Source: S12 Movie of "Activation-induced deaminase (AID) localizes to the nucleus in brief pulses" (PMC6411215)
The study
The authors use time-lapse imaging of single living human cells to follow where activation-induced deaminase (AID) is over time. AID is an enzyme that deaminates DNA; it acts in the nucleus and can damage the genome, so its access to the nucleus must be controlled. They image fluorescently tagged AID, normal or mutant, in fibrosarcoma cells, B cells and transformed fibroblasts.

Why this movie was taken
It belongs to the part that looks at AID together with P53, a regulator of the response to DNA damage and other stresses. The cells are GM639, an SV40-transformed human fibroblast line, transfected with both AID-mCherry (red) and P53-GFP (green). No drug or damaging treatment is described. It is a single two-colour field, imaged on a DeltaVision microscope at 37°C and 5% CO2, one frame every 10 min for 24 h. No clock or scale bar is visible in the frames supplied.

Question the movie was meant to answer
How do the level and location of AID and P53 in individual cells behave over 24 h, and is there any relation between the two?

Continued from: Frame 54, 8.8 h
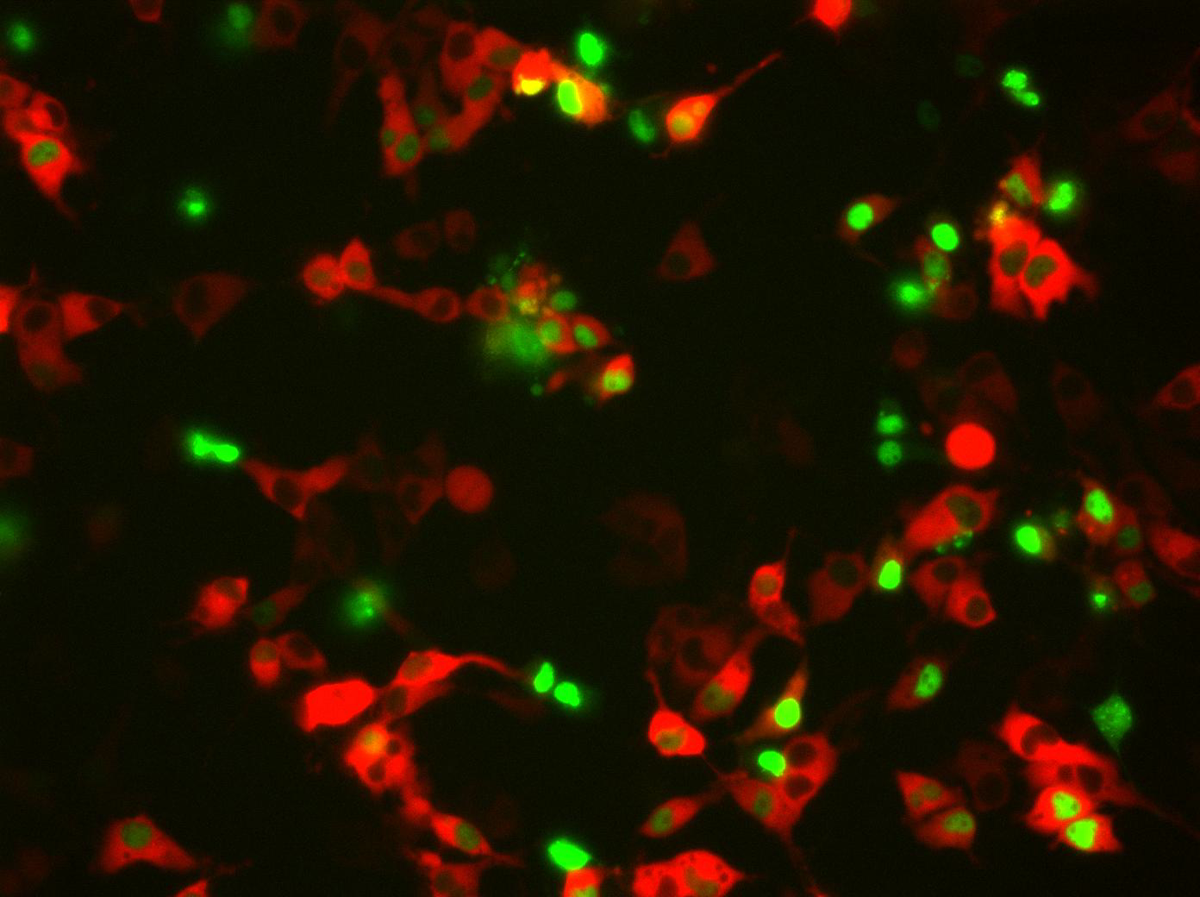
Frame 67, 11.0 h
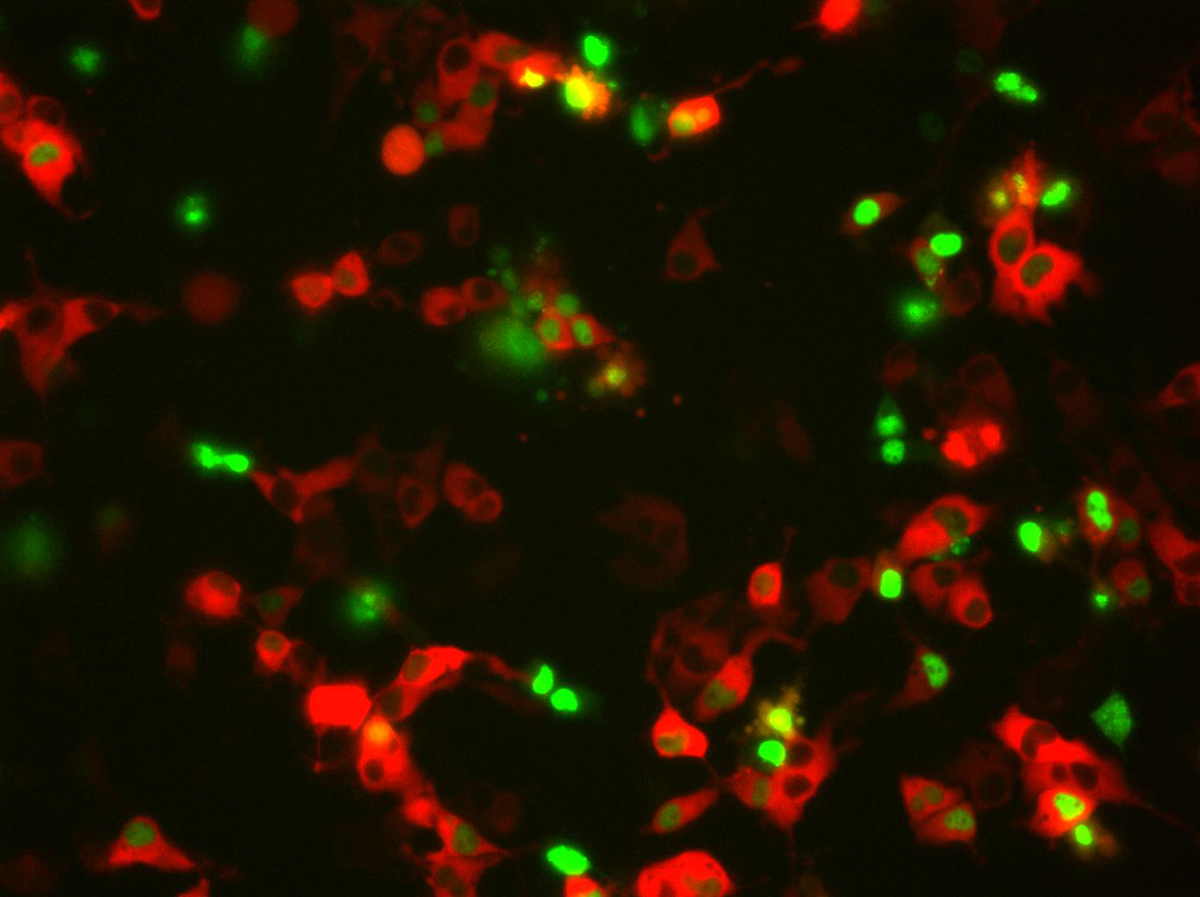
Cells carrying abundant nuclear P53 are now dying one after another. In the central cluster and the lower-right group, P53-bright nuclei lie within AID-containing cytoplasm until about 9.7 h, then both cells are compact with merged signals by 10.0 h. The top cell of the right cluster follows at 10.3 h, the upper-cluster cell by 10.7 h, and the one above the P53-bright nucleus in the lower centre is blebbing by 11.0 h. None shows clear AID entry before collapse. Afterwards the first two lose much of their AID-mCherry while a P53 core persists, again fitting leakage from apoptotic cells. High P53 may promote death, since many neighbours with modest P53 persist, but some P53-bright cells also survive.

Division continues: the faint AID ball left of centre splits by 9.2 h, and its daughters exclude AID again by 11.0 h. The stronger ball beside the paired P53-only nuclei stays round and nucleus-free for about three hours, then breaks into blebbing lobes at 11.0 h. With no visible P53, this is most simply delayed cytokinesis, though death in mitosis cannot yet be excluded. A cell below the upper cluster, with P53-positive nuclei until 10.3 h, rounds by 10.7 h and mixes both proteins, probably in mitosis.

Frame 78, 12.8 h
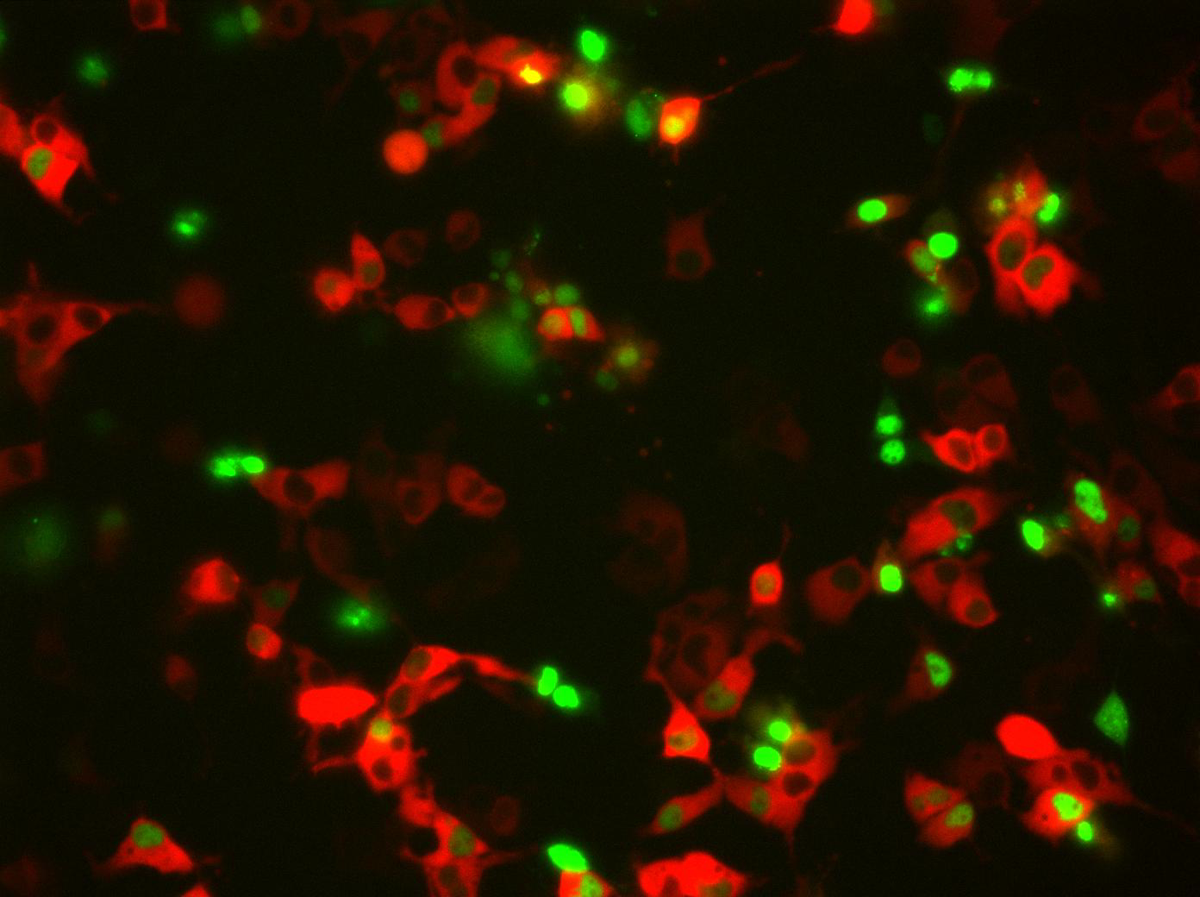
Division restores AID's exclusion from the nucleus, even after a difficult mitosis. The AID-rich ball beside the paired P53-only nuclei had broken into lobes, but by 11.3 h it is resolving into two cells, and by 11.7 h both have AID-mCherry around dark nuclei that persist to 12.8 h. The lobes were probably cytokinesis and the blebbing that can accompany it.

Dying cells do the opposite. In the upper cluster and the lower centre, the two collapsed cells lose much of their AID-mCherry, progressively from 11.3 h, while compact P53-GFP remains. This fits membrane leakage with P53 held in condensed chromatin, and it again produces P53-dominant remnants without AID being repressed.

The ball below the upper cluster is still undivided after about two hours, and an AID-rich cell at lower right becomes a smooth, nucleus-free oval by 12.8 h, probably in mitosis. Most other AID cells, with or without nuclear P53, keep AID cytoplasmic.

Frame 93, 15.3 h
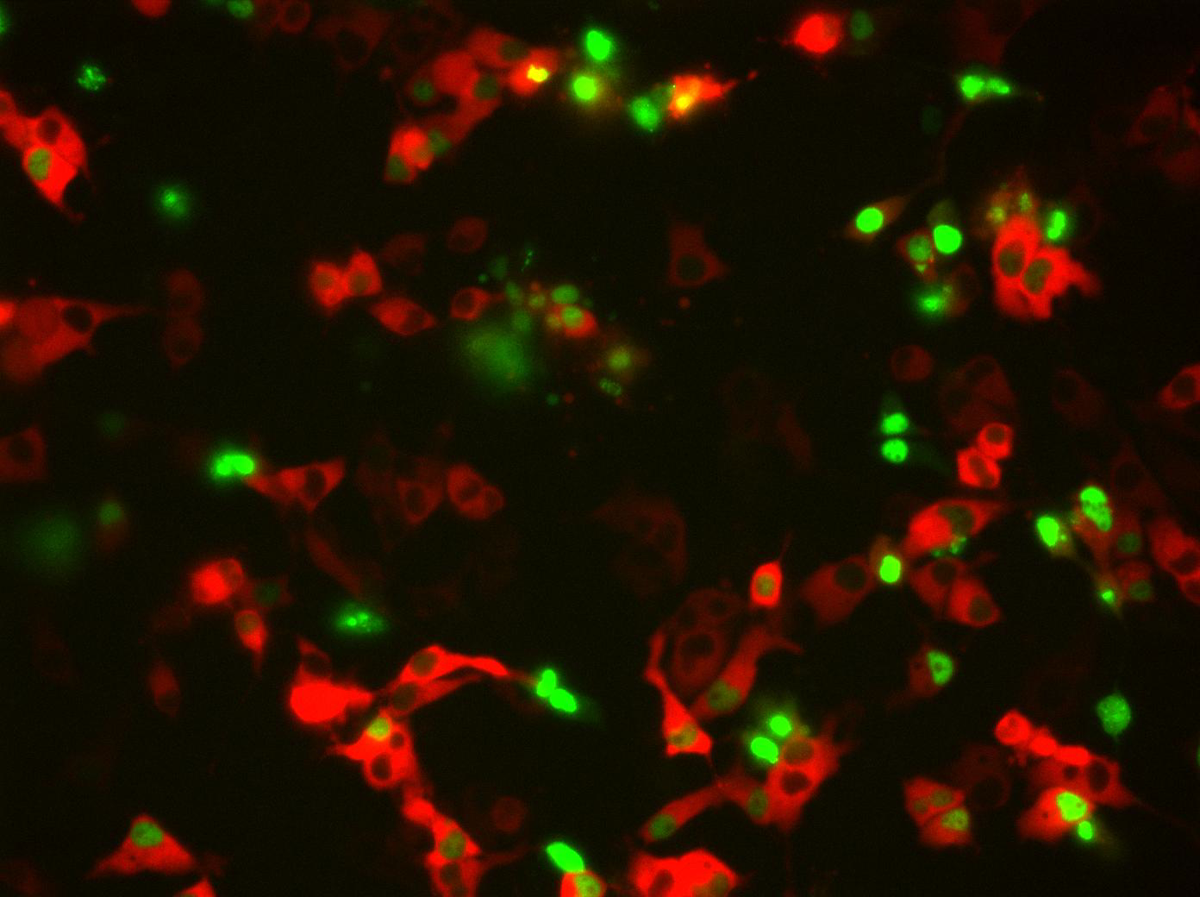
Division keeps opening and rebuilding the barrier between AID and the nucleus. The AID-rich ball below the upper cluster, undivided for over two hours, splits by 13.3 h, and by 15.3 h P53-GFP is visible in compact nuclei among its daughters, with AID-mCherry around them. Nuclear P53 thus reappears after mitosis without bringing AID along. The faint ball at far left divides by 13.7 h and both daughters exclude AID again.

At the left edge, an AID cell keeps a dark nucleus until 14.0 h and is a nucleus-free ball by 14.2 h, showing how abruptly mitotic envelope breakdown admits AID; it is still undivided. The lower-right oval stays nucleus-free until about 14.7 h, then breaks into several lobes by 15.0 h. An earlier lobed ball recovered into two cells, so this may be blebbing cytokinesis, though multipolar division or death remains possible. A cell in the upper cluster loses its dark nucleus and rounds, probably entering mitosis.

The double-positive cell right of that cluster, with P53 inside an AID-rich body, collapses between 14.5 and 15.0 h into a blebbing body with merged signals, consistent with apoptosis. Most interphase cells, including P53-positive ones, still keep AID cytoplasmic.

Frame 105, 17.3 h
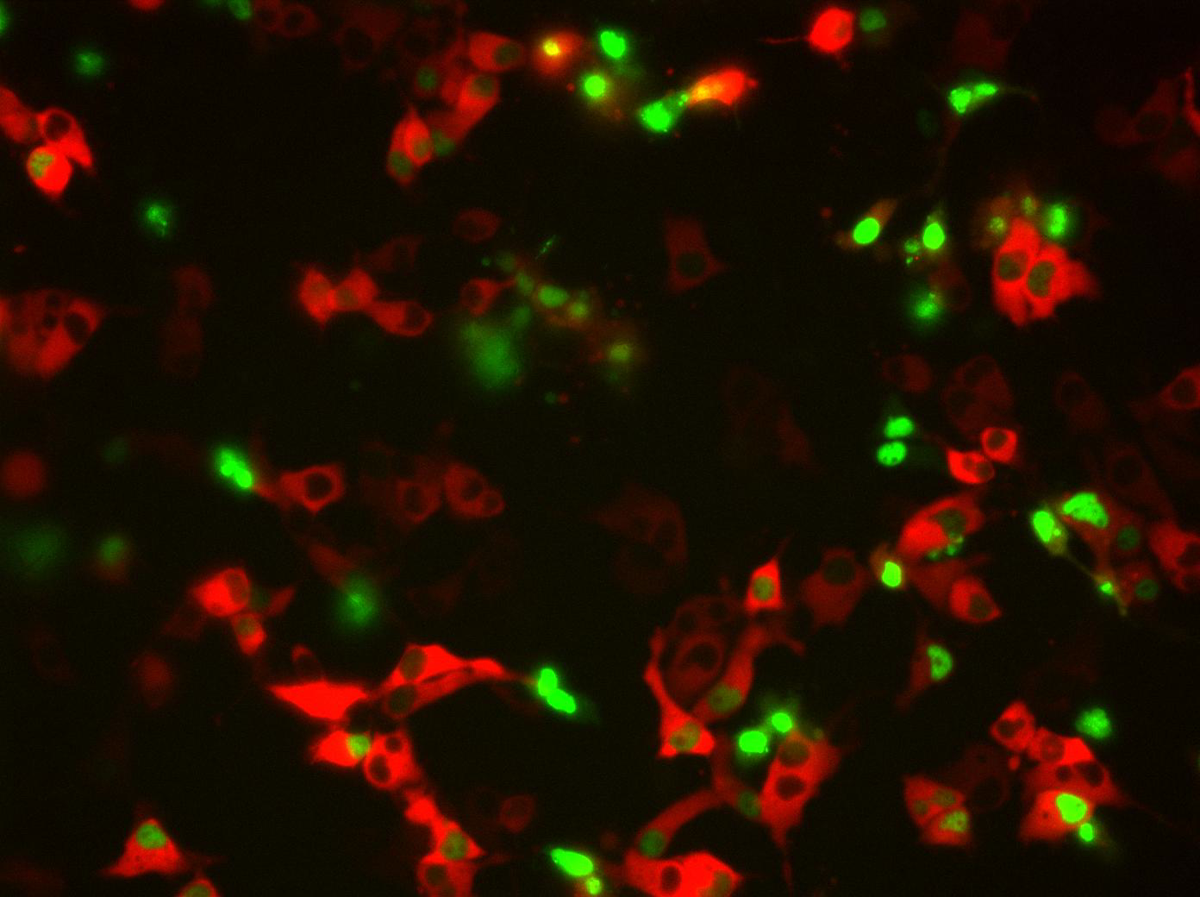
Death again strips AID from cells that keep P53. In the central cluster, an AID-rich cell containing P53 compacts with merged signals by 17.0 h, and by 17.3 h nearly all its AID-mCherry is gone while a dim P53 core remains. Such an abrupt loss fits membrane rupture better than reduced AID synthesis. Beside the P53-bright cell in the right cluster, the rounded cell whose AID boundary came and went during the first hours, and whose P53 has since grown, is compact by 16.3 h and then leaves P53-containing fragments. At the lower edge, a third double-positive cell collapses at about 16.7 h, and nearby the P53-filled fan withdraws its processes by 16.3 h into a lumpy body, so its earlier re-spreading was followed by probable death. The cell that collapsed near 15.0 h still retains abundant AID, so leakage can lag well behind collapse.

The lower-right lobes become cells with AID around dark nuclei, as expected of daughters, although multipolar division remains possible. The left-edge ball that rounded at 14.2 h breaks up from about 15.7 h, and by 17.0 h AID outlines about four small dark nuclei in its place. That is more than a normal division gives, so chromosome missegregation or micronucleation is likely. A fainter AID cell beside it rounds by 17.0 h. Elsewhere, interphase cells still keep AID cytoplasmic.

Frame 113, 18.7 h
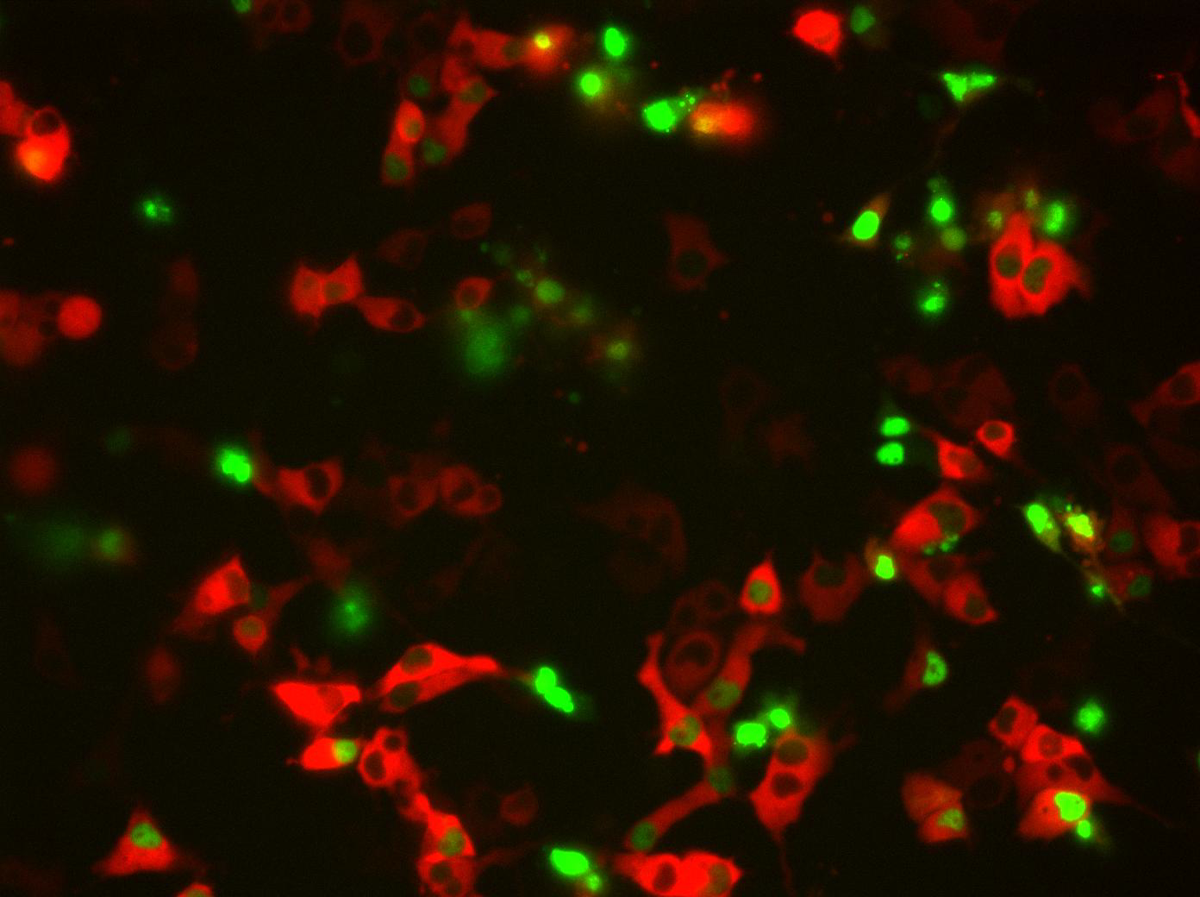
A lower-right AID cell admits AID to its nucleus without dividing or dying. It carries two dark, faintly P53-positive nuclei or nuclear lobes until 18.2 h; by 18.3 h AID-mCherry fills both, and nuclear AID roughly equals cytoplasmic AID through 18.7 h. The cell stays spread, and P53-GFP spreads weakly into the cytoplasm but remains mainly nuclear. Both nuclei filling within 10 minutes suggests a cell-wide change in transport or an aborted mitotic entry, unless they are lobes sharing one ruptured envelope. Its neighbour, with more nuclear P53, keeps excluding AID.

Strongly P53-positive cells keep dying. In the lower-right P53-bright pair, the cell that mixed both proteins at 3.0 h holds a large P53-GFP nucleus with dim AID until 18.0 h. By 18.2 h it shrinks with AID at its rim, and by 18.5 h it is a compact body with overlapping signals. Compaction probably concentrates dilute AID. Farther up, a P53-bright cell with little AID breaks into round P53-containing bodies by 17.8 h, consistent with apoptosis.

At the left edge, an AID cell rounds by 18.0 h, probably in mitosis; the fainter ball below it remains undivided. At upper left, a P53-positive cell loses its distinct nucleus and rounds, which could be mitosis or early death.

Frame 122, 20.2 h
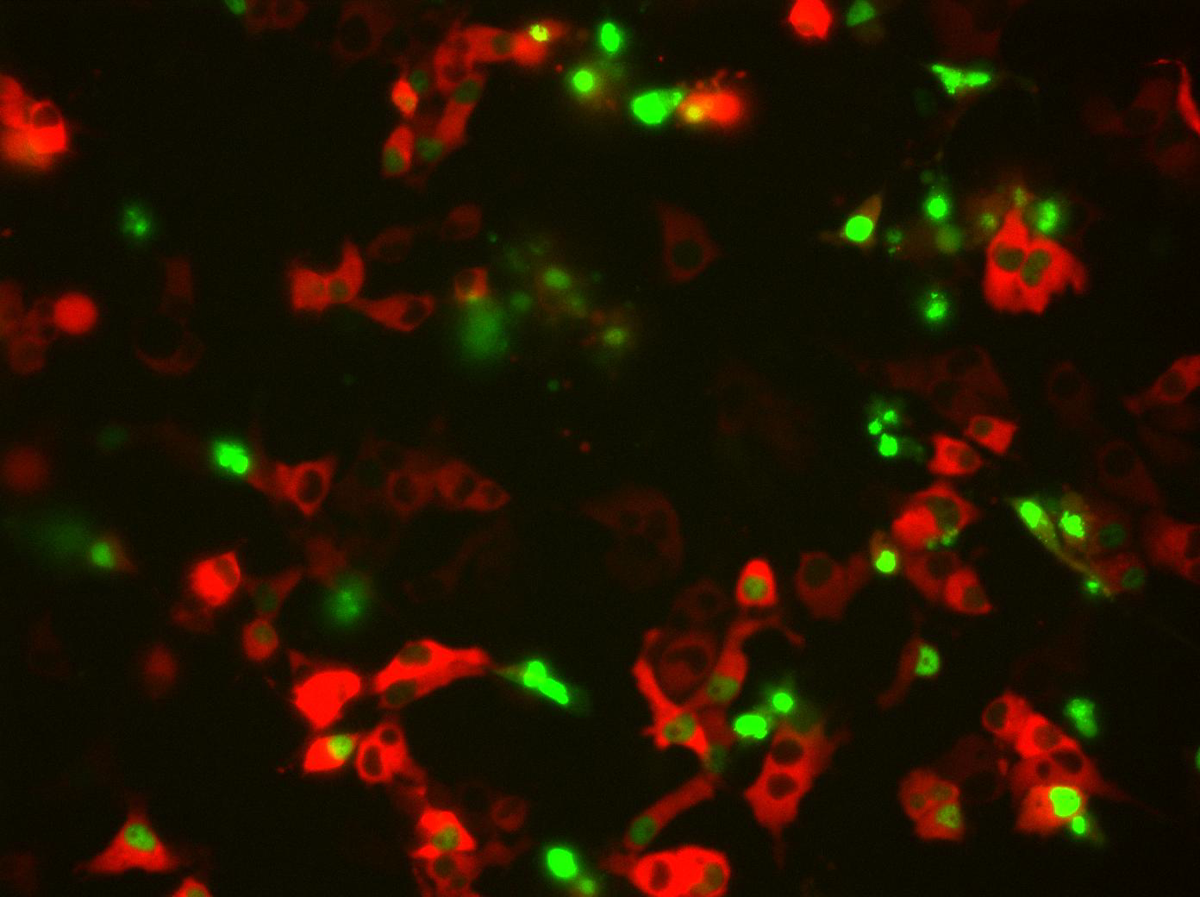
AID is excluded again after the episode in the lower-right cell: its two nuclei darken from about 19.2 h, and by 20.2 h nuclear AID is back to near 0.6 of the cytoplasmic level, with faint P53 inside. Entry therefore lasted about an hour and was reversible without division.

P53-rich cells continue to die. Of the paired nuclei with P53-GFP but no visible AID-mCherry, one is intact until 19.3 h and breaks into several bodies at 19.5 h, consistent with apoptotic fragmentation; its partner begins to bleb by 20.0 h. P53 had built up in both since about 4 h without detectable AID, so AID is probably not required for this death. In the lower-right pair, the cell that collapsed at about 18.5 h loses most of its AID signal from about 19.2 h onward, as expected from leakage. Its P53-bright partner instead extends into a long spindle with P53 along its process, so even high, partly cytoplasmic P53 is compatible with active motility.

Left of the lower centre, a spread AID-rich cell retracts into a compact polygon by 20.0 h without forming a ball. The two left-edge AID balls remain undivided, the fainter for over three hours, suggesting mitotic delay if they are mitotic. Most interphase cells still exclude AID from nuclei.

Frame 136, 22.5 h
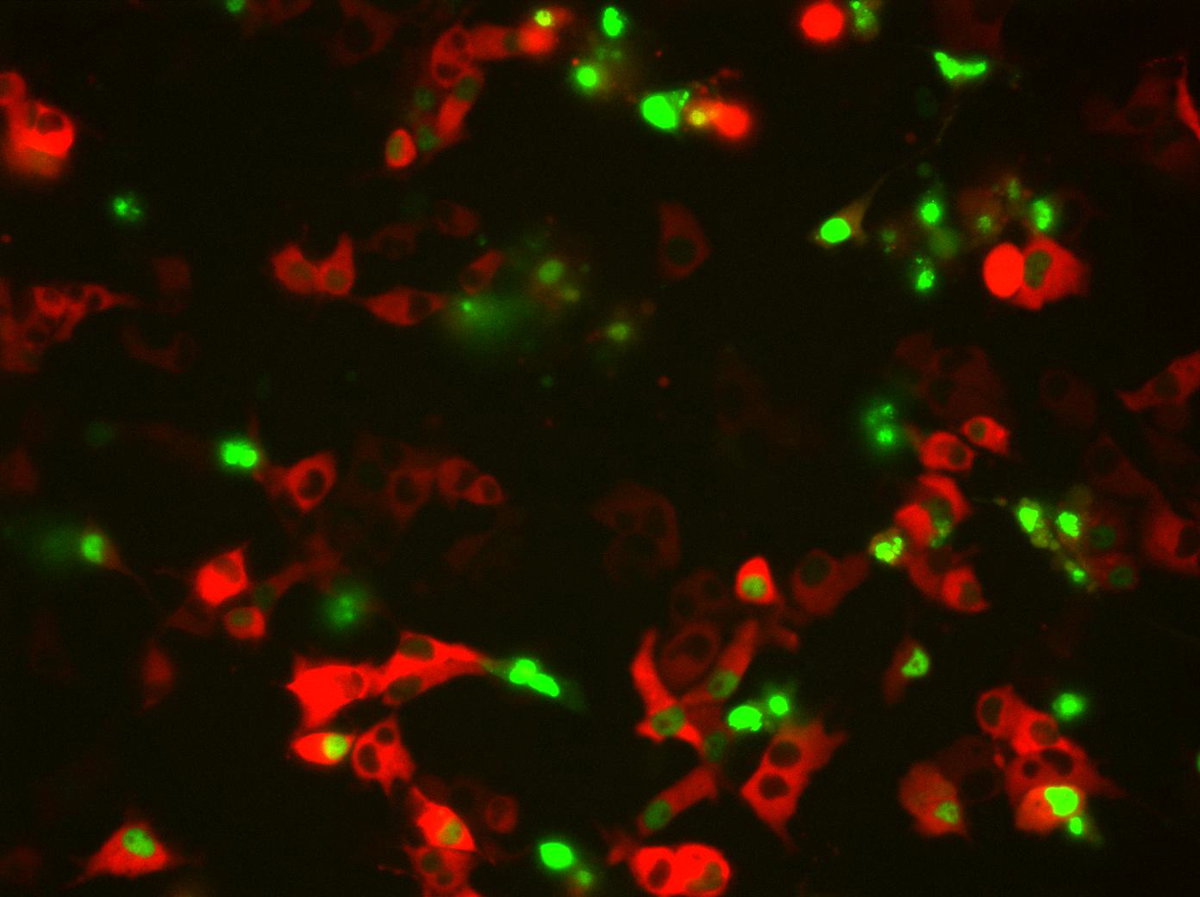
The lower-right cell that admitted AID at 18.3 h does so again, so its barrier fails repeatedly. Its two nuclei are dark until 21.3 h, blur at 21.5 h, and by 21.8 h nuclear AID-mCherry again equals the cytoplasmic level; overlap persists through 22.5 h. It remains attached and its P53-GFP stays largely nuclear and does not rise, so nuclear AID here triggers no prompt P53 increase.

Division also changes AID's distribution. At the left edge, the fainter ball splits by 20.3 h after more than three hours, and the stronger one divides by 21.3 h; the latter's spread daughters show AID around darker nuclei by 22.5 h. In the right-hand AID-rich pair, one cell keeps faint nuclear P53 until 20.5 h, loses its nuclear boundary by 21.0 h and becomes a smooth oval, probably in mitosis. Its partner still excludes AID, so the change is cell-autonomous.

The P53-bright spindle at lower right keeps its long process until about 22.0 h, then collapses into granular bodies by 22.5 h, consistent with apoptosis. Its earlier motility therefore did not mean lasting tolerance of high P53. A compact double-positive cell nearby also becomes lobed. The AID-rich cell left of the lower centre re-spreads, so its retraction was transient contraction.

